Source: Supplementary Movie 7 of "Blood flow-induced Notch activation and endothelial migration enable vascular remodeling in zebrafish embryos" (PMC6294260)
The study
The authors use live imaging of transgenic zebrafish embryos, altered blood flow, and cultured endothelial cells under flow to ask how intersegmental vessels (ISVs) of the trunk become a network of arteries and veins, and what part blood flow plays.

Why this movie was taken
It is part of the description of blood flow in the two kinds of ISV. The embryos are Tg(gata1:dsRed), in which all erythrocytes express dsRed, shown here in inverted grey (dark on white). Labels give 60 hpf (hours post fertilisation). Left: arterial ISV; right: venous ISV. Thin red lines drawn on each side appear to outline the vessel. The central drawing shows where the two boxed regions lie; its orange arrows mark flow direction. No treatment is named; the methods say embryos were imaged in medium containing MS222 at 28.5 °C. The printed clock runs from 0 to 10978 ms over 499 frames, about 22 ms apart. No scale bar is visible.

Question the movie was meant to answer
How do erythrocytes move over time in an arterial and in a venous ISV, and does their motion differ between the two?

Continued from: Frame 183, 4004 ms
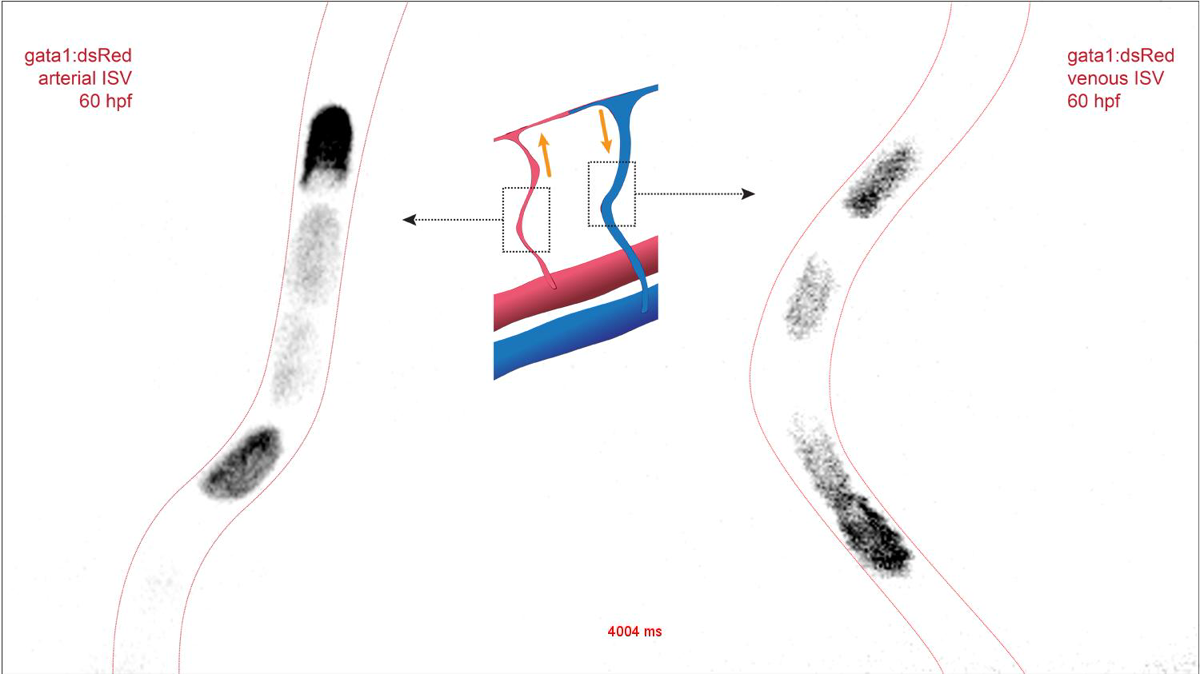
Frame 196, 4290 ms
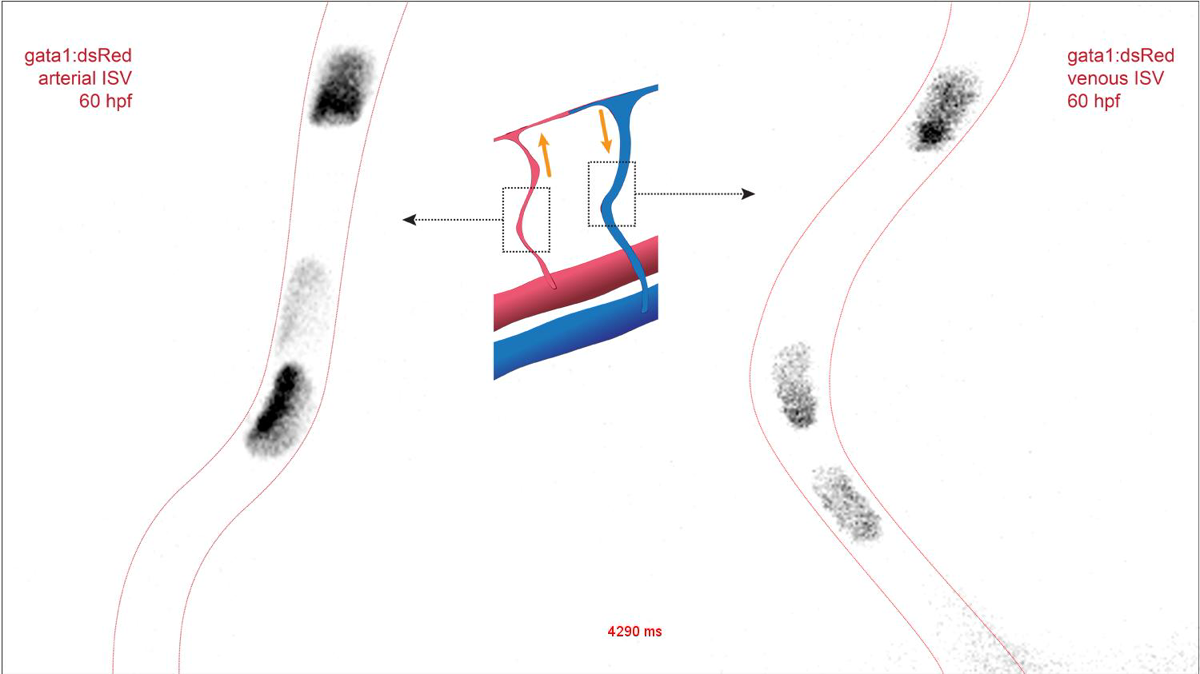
The arterial ISV moves from diastole into another heartbeat surge. Until about 4136 ms its erythrocyte file creeps dorsally at low, nearly constant speed, then cells in the bend and beyond it accelerate together, reaching roughly four to six times that pace by 4246 ms. The fastest has begun to slow by 4290 ms, while those behind are still moving quickly. Surges rising most steeply near 3200, 3680 and 4170 ms are about 480 ms apart, a regular rhythm of about two beats per second. Flow again persists through diastole, so the earlier near-pause is not a fixed feature of each cycle.

The venous ISV keeps its cells moving ventrally within a much narrower speed range. One slows by about a third on reaching the bend, where its predecessor had also moved slowly. The outlined venous lumen is widest there, so the same flow would carry cells more slowly, a local effect added to the pulse. All three visible cells quicken slightly in the last 44 ms, probably the start of the next venous beat. The touching pair fades and blurs at the ventral exit, probably leaving focus.

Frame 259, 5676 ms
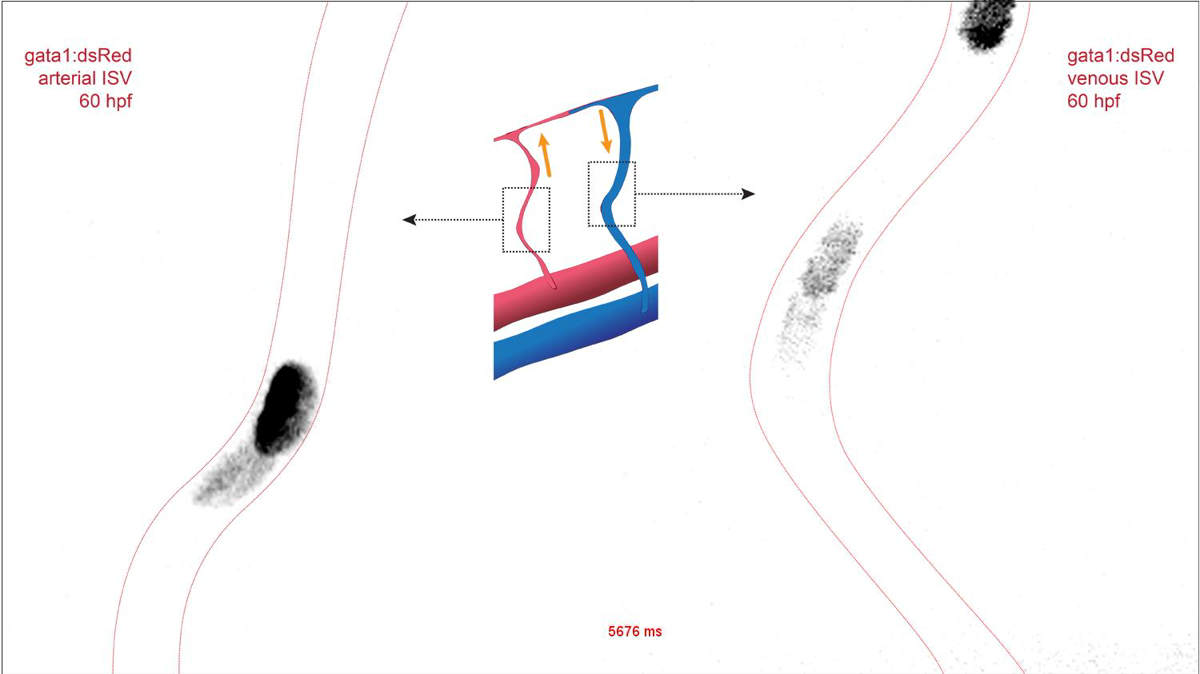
The arterial ISV keeps transporting erythrocytes dorsally in a strongly pulsed stream. Bursts begin near 4680 and 5190 ms, and their steepest rises remain about 500 ms apart. Around 5214 ms a labelled cell that had crept through the bend clears the dorsal end within about 240 ms. Its successors arrive late in that push and are caught in the bend by the next lull, where their speed falls to less than a tenth of the preceding peak by about 5630 ms. This second near-standstill shows that aortic drive sometimes almost vanishes before a beat, though in most cycles the cells keep creeping.

The venous ISV also varies more than a nearly steady stream would. Its erythrocytes upstream and downstream of the bend move fast together until about 4470 ms, both slow two- to threefold, and then the upstream one speeds up again, with further rises near 4800 and 5200 ms. Slowing at both sites favours a transmitted pulse over local geometry. A later pair closes up approaching the bend, consistent with local slowing where the outlined lumen is widest.

Both supplies remain irregular: the arterial segment nearly empties around 4950 ms and the venous around 5150 ms, then each refills.

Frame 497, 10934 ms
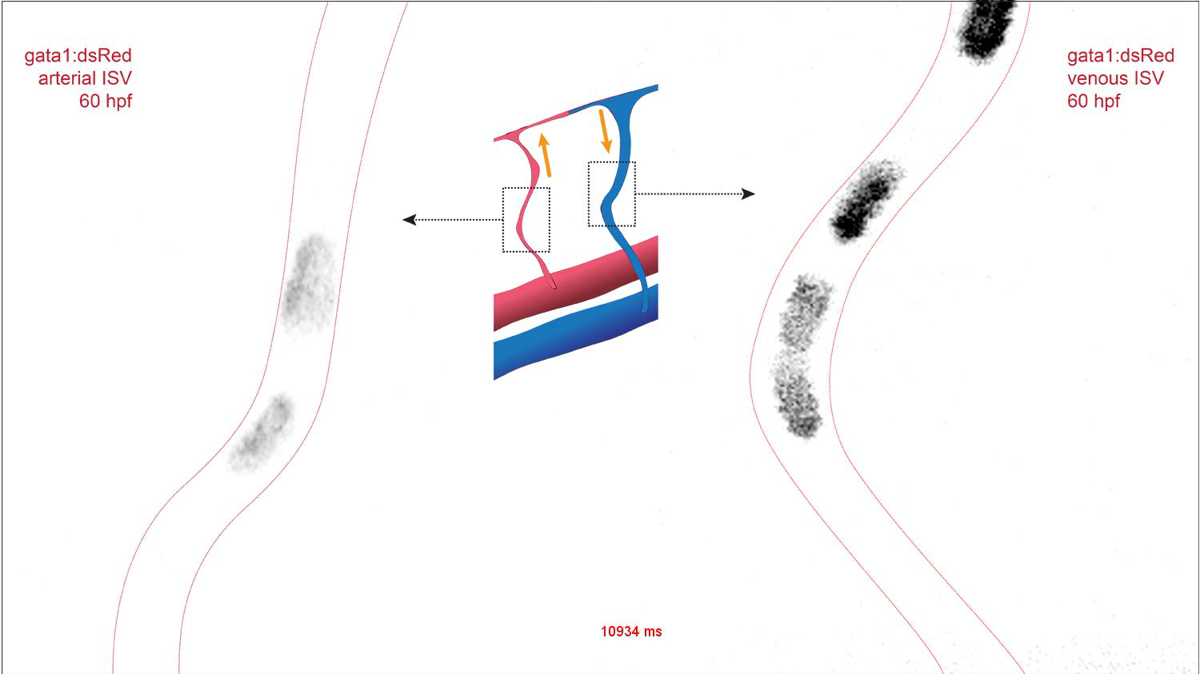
The arterial ISV keeps receiving a heartbeat burst about every 500 ms through this interval, ten to eleven in all, and the venous ISV keeps its weaker pulse of about two beats per second. Arterial erythrocytes typically speed up four- to fivefold within a beat and the venous ones about twofold, so the difference seen earlier is maintained. The two panels do not stay in step: the venous rise, which followed the arterial one by about 100-200 ms earlier, coincides with it near 5700 ms and precedes it by about 100 ms or more after 10100 ms. Vessels driven by one heart at one time should keep a fixed relation, so they were probably recorded at different times, and a transmission delay cannot be read here.

Erythrocyte supply remains irregular: the arterial segment is empty near 6760 and 7850 ms, and the venous one near 7100 ms. Late in the interval two venous cells, clearly separated upstream at about 10670 ms, close up until they touch as they near the bend, as expected if cells slow where the outlined lumen is widest. Each venous cell's dsRed rises and falls on the way, so it probably turns or crosses the focal plane.

One arterial erythrocyte nearly fills the outlined lumen while the next looks much narrower, probably because flattened cells turn face-on or edge-on.

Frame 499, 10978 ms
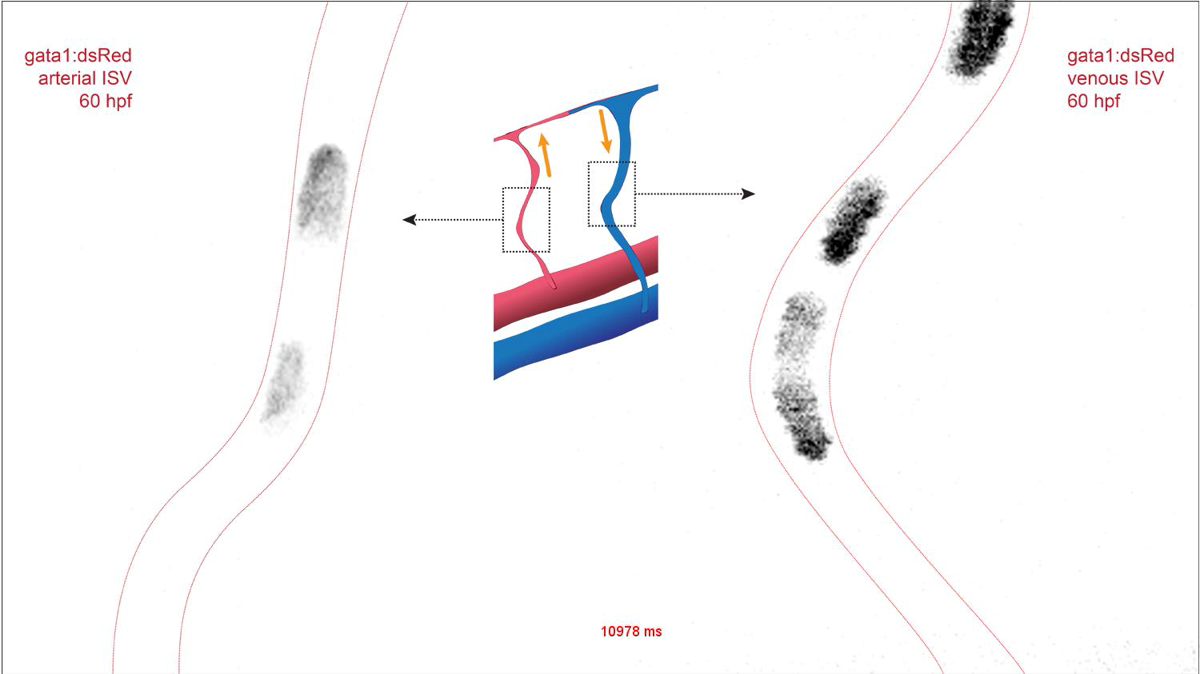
The arterial ISV drives its two erythrocytes rapidly dorsally, probably in the later part of a systolic push that began about 250 ms earlier, while the venous ISV conveys its four ventrally at a near-even, slow pace. The leading arterial cell covers almost its own length in 44 ms at nearly constant speed; the one leaving the bend covers about 60% of that, so local lumen shape or position in the stream probably adds to the heartbeat's effect. Such a short interval, about a tenth of a beat, cannot reveal pulsatility.

In the venous ISV, the leader of the touching pair, now past the bend, moves slightly faster than its follower and the two begin to draw apart. Closing up before the bend and separating beyond it supports local slowing in the widest part of the outlined lumen.

Across the movie, arterial erythrocytes surge with each heartbeat and creep in between, nearly stopping only in some cycles, while venous ones keep a weaker pulse. Damping by resistance and vessel compliance is a plausible inference, since neither pressure nor wall movement is visible.

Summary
The beating heart pushes blood from the dorsal aorta up arterial ISVs, and venous ISVs return it ventrally to the posterior cardinal vein. dsRed-labelled erythrocytes trace this flow; plasma, endothelium and pressure are unseen. Across 0–10978 ms, arterial cells moved dorsally in bursts about 500 ms apart, roughly two per second, without visible reversal. Between bursts they usually crept on, so some forward drive lasted through diastole; they almost stopped from about 2900 to 3190 ms and again near 5630 ms. Venous cells moved ventrally without stopping, speeding and slowing about twofold on a cycle of about 480 ms. Cells at separate places changed speed together, so the heartbeat reaches the vein in weaker form. Resistance and wall compliance probably damp it on the way. Vessel shape adds local differences: venous cells run slower and close up at the bend, where the outlined lumen is widest. Both vessels remained perfused to the end, although erythrocytes arrived irregularly, leaving arterial gaps near 1150, 6760 and 7850 ms and venous gaps near 5150 and 7100 ms.

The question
In the arterial ISV, erythrocytes move dorsally in strong pulses; in the venous ISV, they move ventrally with a weaker pulse. The movie answers clearly that motion differs between these two vessels: within a beat, arterial speed typically changes four- to fivefold, and more than tenfold around the near-pauses, against about twofold in the vein. A published model of the zebrafish trunk likewise gives the caudal vein a weaker pulse than the caudal artery (PMC10721208). The movie answers only partly for ISVs in general, because one vessel of each type is shown. Absolute speed is unknown without a scale bar, and damping is inferred. The two vessels were probably not recorded together, because their rhythms differ slightly (about 500 and 480 ms) and drift out of step, so no arterial-to-venous delay can be read.

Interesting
1. The venous rise follows the arterial one by about 200 ms early on, coincides with it near 5700 ms and precedes it by over 100 ms at the end. Separate recordings explain this best; in Supplementary Movie 8, aorta and cardinal vein filmed in one field share a single rhythm. The drift is clear; the true delay is unknown. Test: image both ISVs and the heart together, then vary heart rate.

2. Some arterial erythrocytes show dsRed concentrated along the leading end and one flank (3564 ms), whereas most venous cells look rod-like. Confinement may bend arterial cells, or they may simply turn through the focal plane. The pattern is clear; its cause is uncertain. Test: fast volumetric imaging with a membrane label.

3. Erythrocytes arrive in clusters and gaps unrelated to single beats. Uneven entry at the aortic branch could make haematocrit, and perhaps endothelial shear, fluctuate. The gaps are moderately certain, since cells can leave focus; the consequence is speculative. Test: record the aortic junction with a plasma tracer, counting cells over many beats.

